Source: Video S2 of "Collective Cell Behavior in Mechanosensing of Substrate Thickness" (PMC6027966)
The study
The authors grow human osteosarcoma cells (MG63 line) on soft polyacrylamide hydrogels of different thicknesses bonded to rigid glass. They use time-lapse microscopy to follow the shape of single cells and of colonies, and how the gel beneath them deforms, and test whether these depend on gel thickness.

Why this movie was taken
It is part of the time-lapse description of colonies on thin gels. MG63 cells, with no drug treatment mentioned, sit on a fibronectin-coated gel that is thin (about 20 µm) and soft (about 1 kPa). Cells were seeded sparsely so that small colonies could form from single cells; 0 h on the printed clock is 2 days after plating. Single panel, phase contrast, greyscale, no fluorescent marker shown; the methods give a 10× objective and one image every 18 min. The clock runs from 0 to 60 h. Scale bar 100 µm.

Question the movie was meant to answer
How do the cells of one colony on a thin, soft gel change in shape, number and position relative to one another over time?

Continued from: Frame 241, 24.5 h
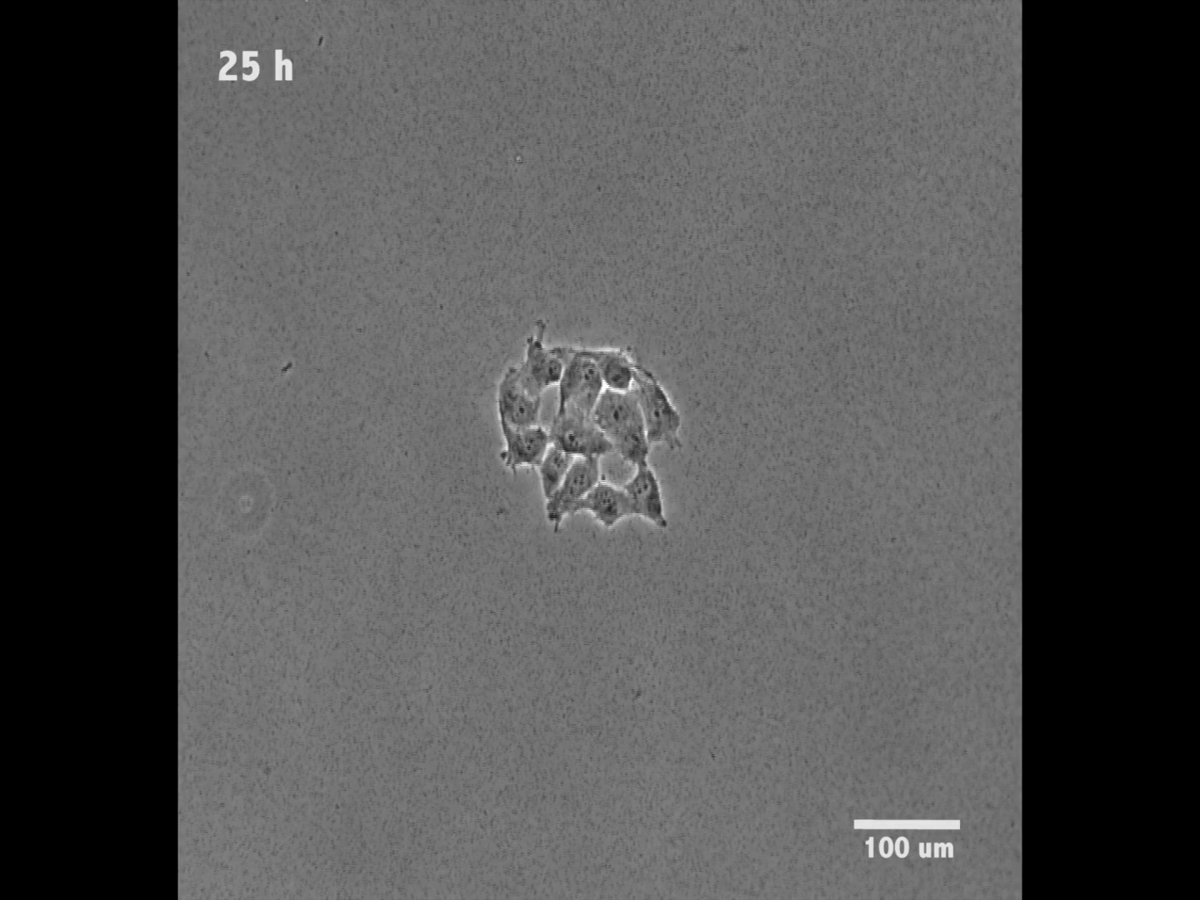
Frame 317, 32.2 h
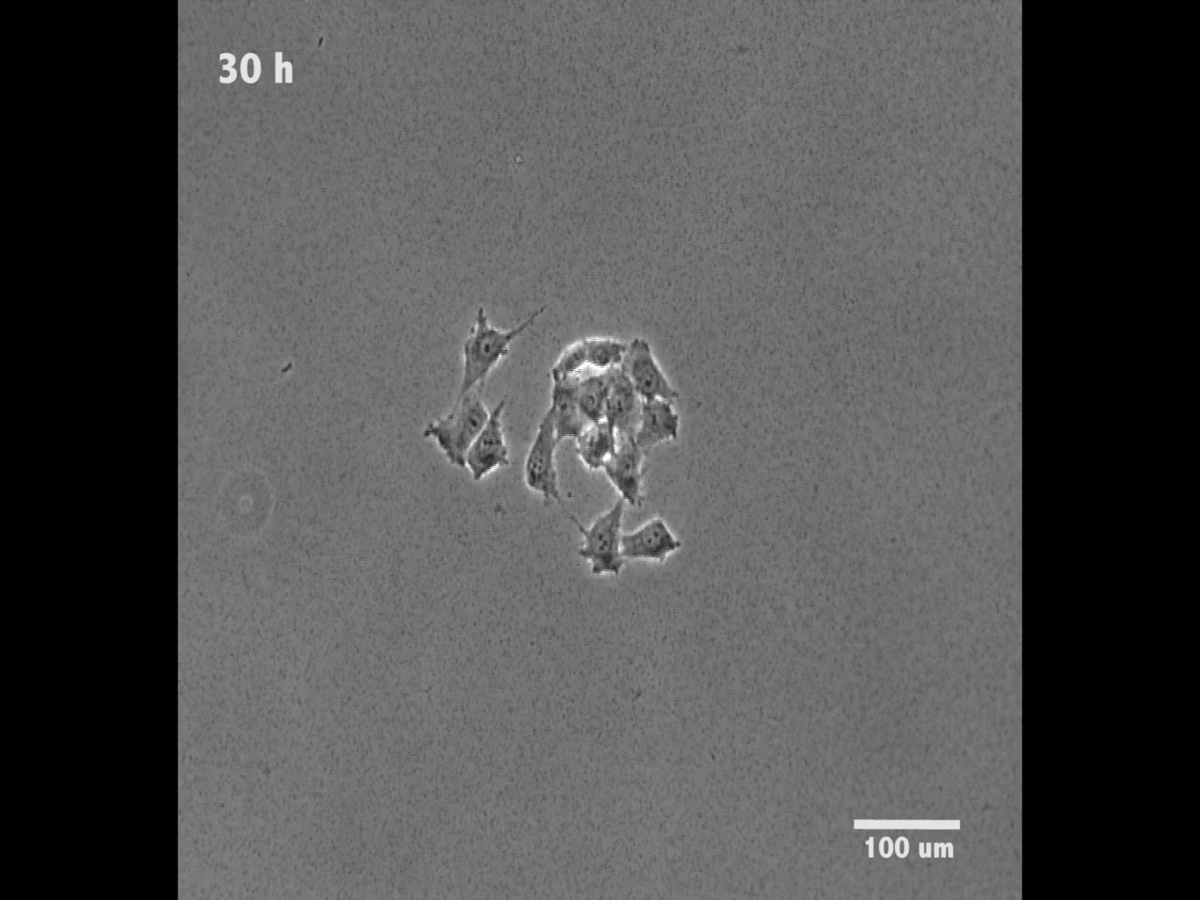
The colony is now fragmenting just as a second round of divisions begins, so the loosening inside it has become partial dispersal. Three left-hand cells line up by 25.8 h, keep only thin links to their neighbours at 27 h, and are free by 28.2 h. They move off together, their outer edge ending about 70 µm further out. The lower two cells pull away more slowly and remain at most tip-to-tip with the main group. Outward traction on the gel probably exceeded the strength of a few labile junctions, while contacts within each subgroup held.

A gap inside the main group widens from about 26.6 h and makes it a ring by 28 h. Two cells on opposite sides of the ring then round up together: both are spheres at 28.8 h with a dark bar inside, probably chromosomes on a metaphase plate, and are blebbing and splitting by 29.1 h. Their daughters flatten as the inner cells gather upward and refill the space. The top cell, left without neighbours by 29.1 h, is fully round by 30.3 h and splits by 30.9 h into two daughters that respread as an arched cap touching the group. Rounding drew some contacts out to threads and probably helped break them, but the trio and the ring had come apart beforehand. About 15 cells remain, so the earlier cohesion was temporary.

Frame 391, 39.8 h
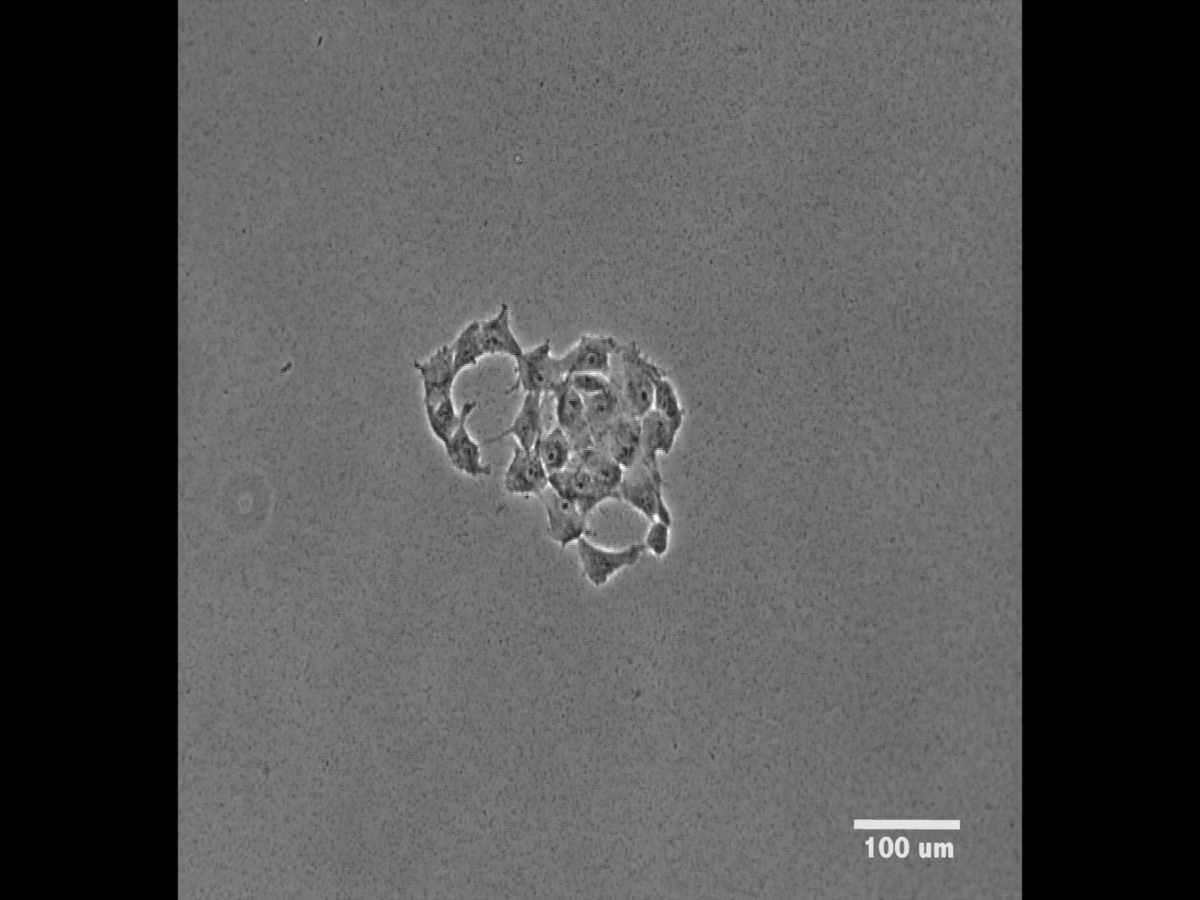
The dispersal is reversing: the burst of divisions continues and fills the gaps, and the separated groups rejoin the colony. A lower cell is round at 33.1 h and has become two linked cells by 33.4 h. Four more divide together at about 34.6–35.5 h: the inner cell of the left trio, a central cell, an upper right cell and the lower-right cell. The other two trio cells are both round at 37.0 h and a cell above the main group's central hole at 37.3 h, with pairs replacing all three by about 38 h. These eight divisions bring the colony to about 23 cells. With the three just before, nearly all of the dozen cells have now divided roughly a day after the first burst, so relatives still cycle loosely together.

The left daughters first touch the main group at their lower end, but by 39.8 h that contact is nearly lost and the arc is joined at the top instead. Its outer edge hardly moves, so new cells and protrusions bridge the gap. The lower chain swings round into a loop, while spreading cells close the main group's central hole. Easily remade junctions probably allow this; attraction through gel deformation is possible but untested here. The earlier dispersal was therefore temporary.

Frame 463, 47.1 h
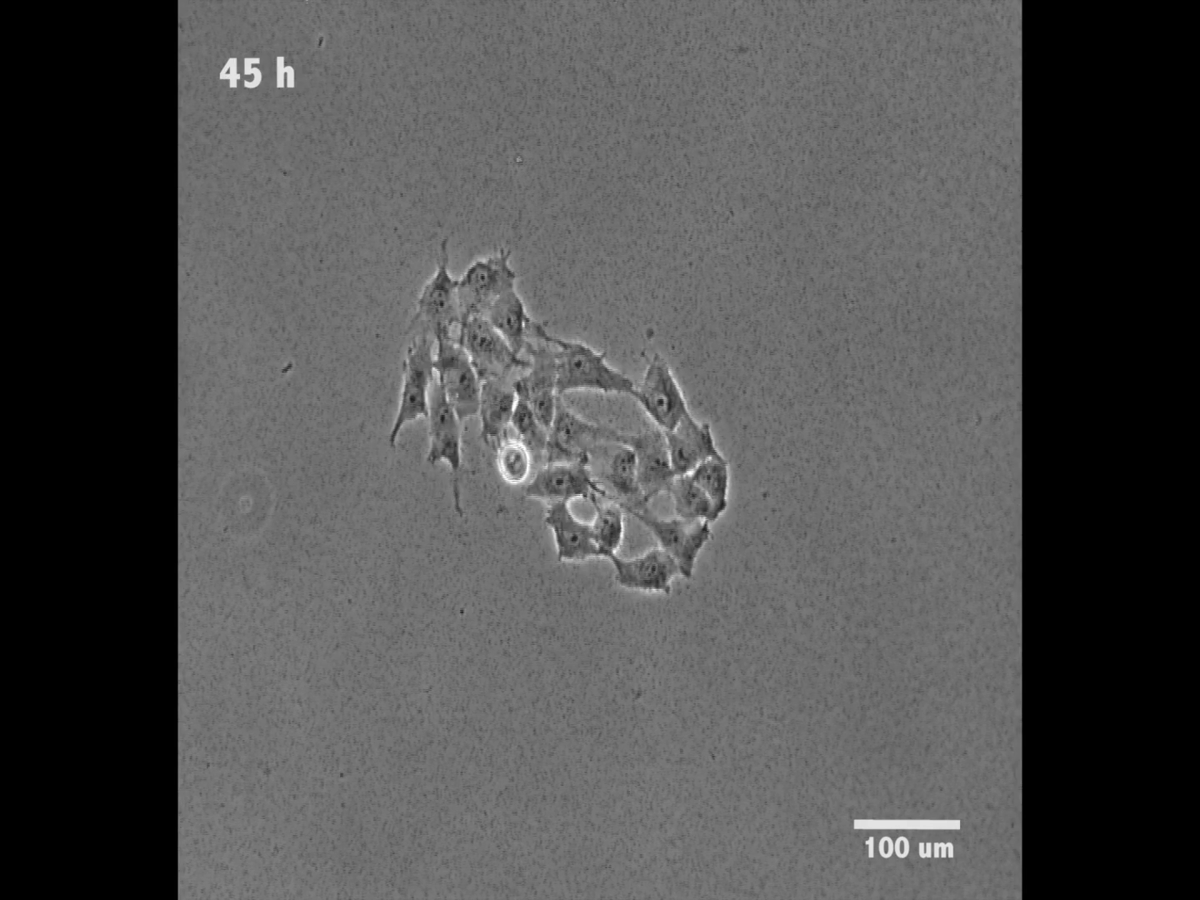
The colony is spreading as a loose network, with left-hand cells filling one gap while the main group opens others. The left arc closes into a ring by 41.0 h and loses its lower contact by 42.2 h, then its cells spread inward and fill the hole by 44.7 h. The main group first narrows its lower loop from about 65 to 30 µm across without sealing it, and later parts along curved clefts into several openings. Actin-driven spreading probably narrows gaps, while actomyosin pull on labile junctions could reopen them.

The longest axis grows from about 280 to 390 µm as the upper-left cells advance outward. Some left-hand cells become spindle-shaped with long tails pointing away from that advance, probably trailing adhesions, though they could be protrusions.

Division adds little: a cell at the neck between groups is round at 43.5 h, with two small cells there by 44.7 h. Another nearby is round at 47.1 h, probably in mitosis. The count is about 24–26, so this elongation comes mainly from migration and spreading, while thin bridges still hold the colony together.

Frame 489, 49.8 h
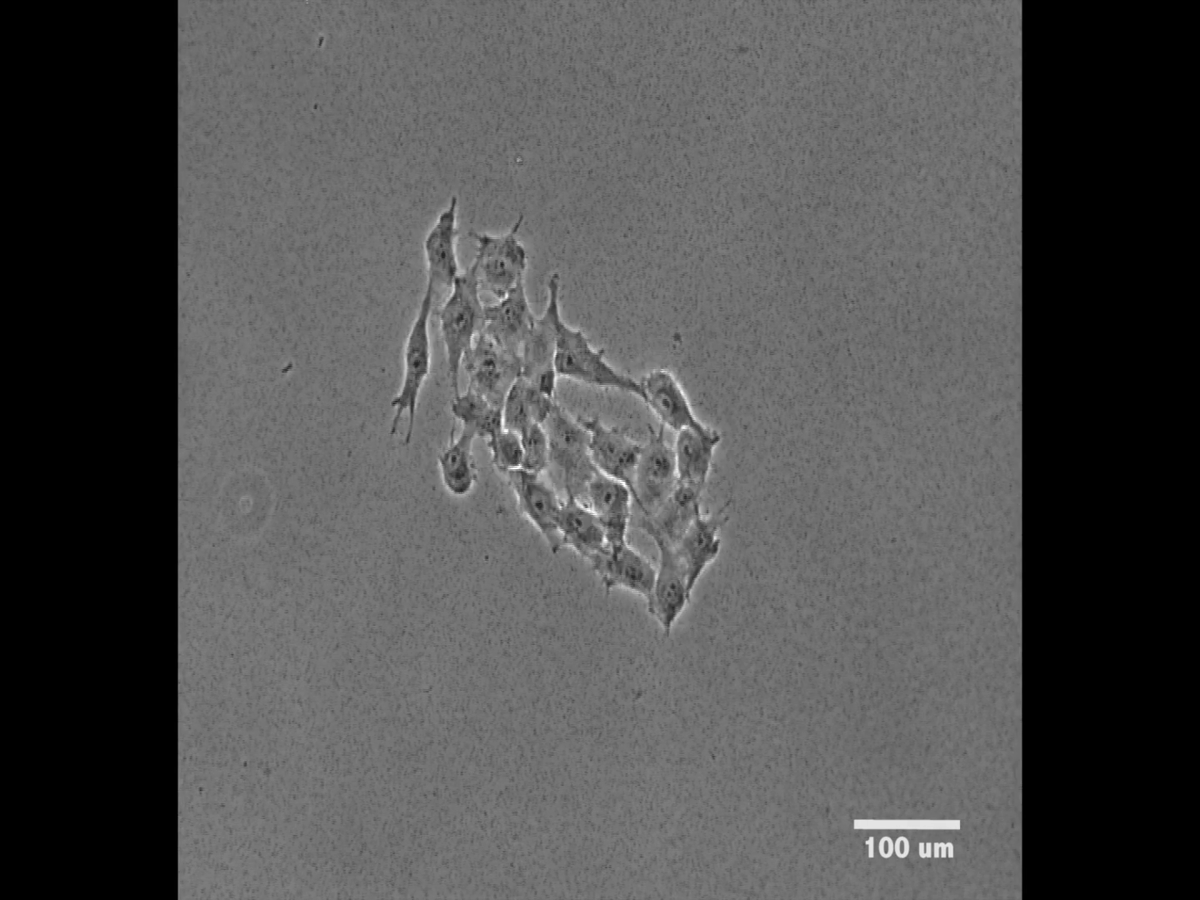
The colony is stretching further into a network while packing cells along its lower left side. Its long axis grows from about 390 to 455 µm as the upper-left and lowest cells advance in opposite directions. The outer left pair becomes a spindle-shaped, end-to-end file that parts from its inner neighbours over much of its length, suggesting stronger grip on the gel than on side contacts.

The round cell at the neck was indeed in mitosis: it is blebbing at 47.6 h, and small, flattening cells occupy its place by 48.1 h. The lower cells meanwhile close the small round gap and line up into a nearly continuous margin, while the large upper right opening persists. Closure is therefore local, probably through protrusion and remade junctions.

One long left-hand "tail" needs reinterpreting: its cell body moved down into it by 48.1 h, so it was a leading protrusion. That cell then shortens and rounds but stays tethered. About 25–27 cells remain linked, some only by thin strands.

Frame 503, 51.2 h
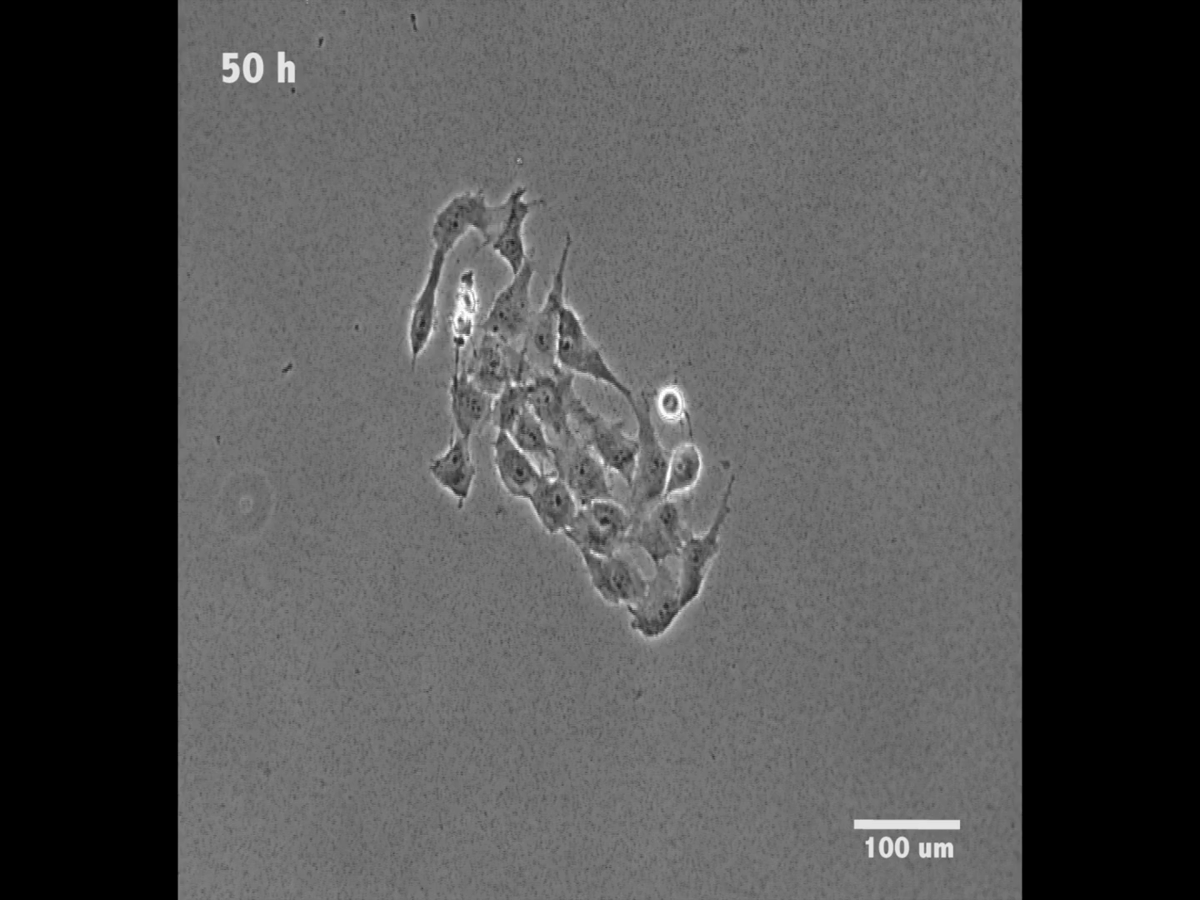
The colony may be entering another round of division, while neighbours rebuild links around the rounding cells. The inner upper-left cell and the upper-right edge cell both go from elongated to round by 51.0 h. The right-hand cell then tightens into a sphere held by a fine strand, probably a retraction fibre, which fits mitotic rounding. The left-hand one becomes elongated, bright and blebbed between thin tethers: cytokinesis is plausible given earlier blebbing divisions, but death cannot be excluded until daughters respread.

The right-hand cell drops out of the margin, yet the opening stays bridged because an inner neighbour has extended up to the tip of the long cell above. At the top, the outer left file, which had been parting, is joined to the top cell by a thin bridge that thickens into an arch. Its lower cell withdraws its forked tail by about 70 µm, probably through adhesion release and contraction. The tethered lower-left cell respreads into a triangle, so its rounding was temporary.

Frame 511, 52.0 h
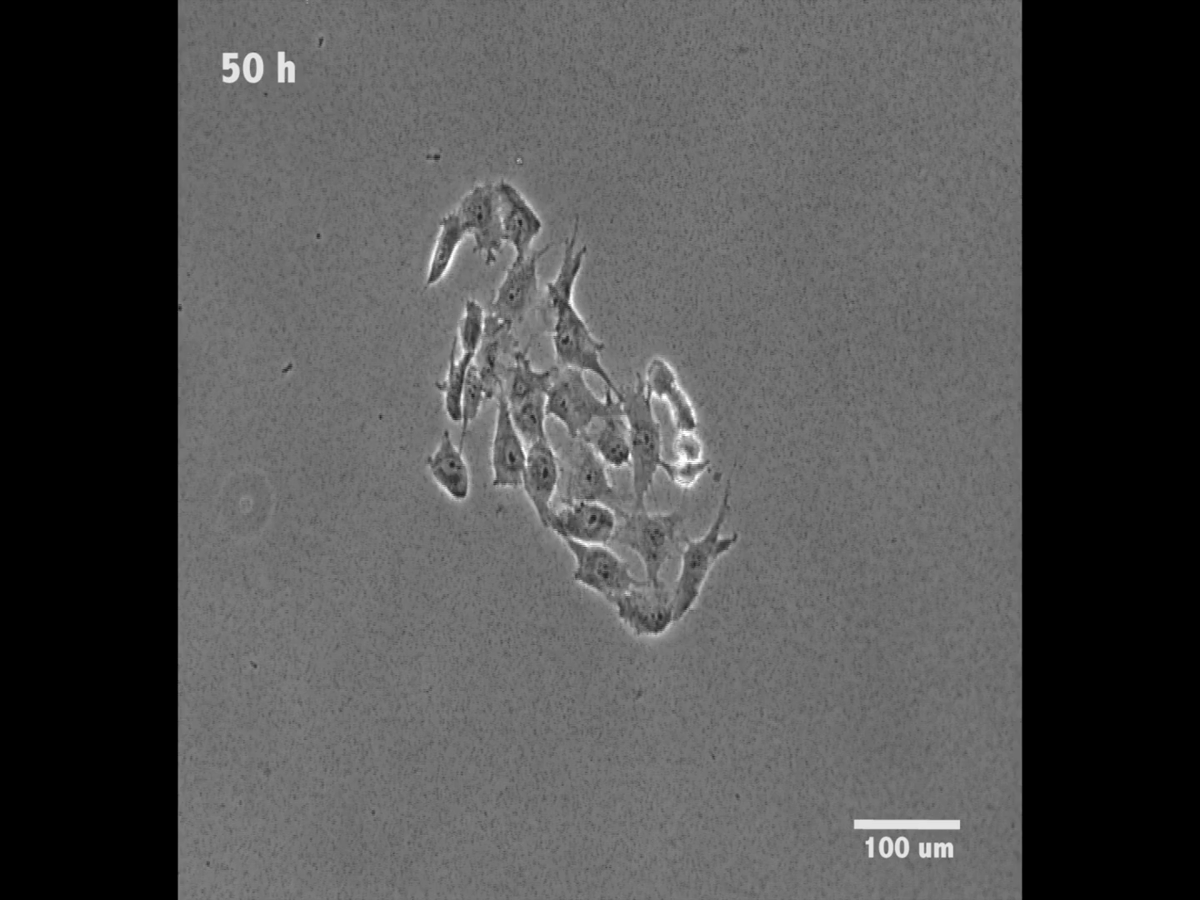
The colony is completing a cluster of divisions, and the daughters regain their grip on the gel quickly. The blebbed cell at the upper left was dividing, not dying: two spindle-shaped cells replace it by 51.5 h and flatten to dark bodies by 52.0 h. The rounded right-hand cell likewise leaves two small, ragged daughters by 51.5 h, which elongate into an arched file. The teardrop-shaped cell just below them rounds up at the same time, and by 52.0 h has become two bright, spiky lobes, probably in cytokinesis. These would bring the colony to about 27–29 cells.

Elsewhere, cells keep trading contacts. The outer upper-left cell retracts its tail by roughly another 75 µm, and the top three cells tighten into a compact arch. An inner cell spreads into the large right-hand opening and narrows it to a slit, but clefts widen between the lower cells. Protrusion and actomyosin pull probably account for both, so cell number rises without the network becoming a continuous sheet.

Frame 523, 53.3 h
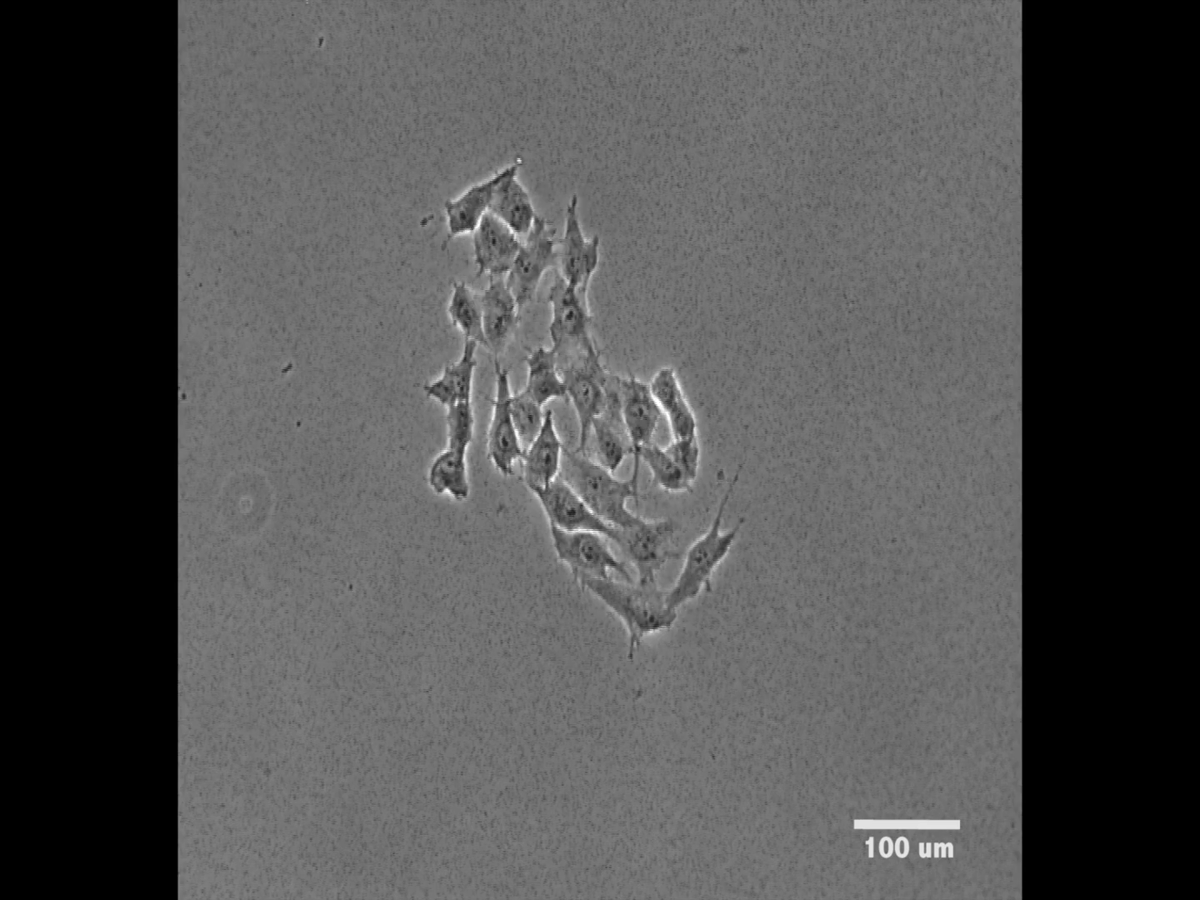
The colony has finished this cluster of divisions and is turning the new cells into linked chains around open spaces. The two bright lobes on the right flank were in cytokinesis: they have flattened into an arc by 52.4 h and are dark, spread cells by 53.3 h. With the earlier daughters they form a hook whose lower end now touches the inner group. No cell is rounded now, and about 28–30 are present.

On the left, the outer cells and the tethered lower-left cell join end to end by 52.7 h, while a long cleft separates this file from the main group. By 53.3 h only its top end remains linked, by a narrow bridge. Stronger grip between file members than across the cleft could explain this, as in the earlier breakaway trio.

The top arch folds as its outer cell draws up and its middle cell moves down against the cell below, closing the gap between them. Inner cells part around a new opening, while the lowest cell spreads and extends a spike outward. Protrusion and contraction probably drive this reshuffling.

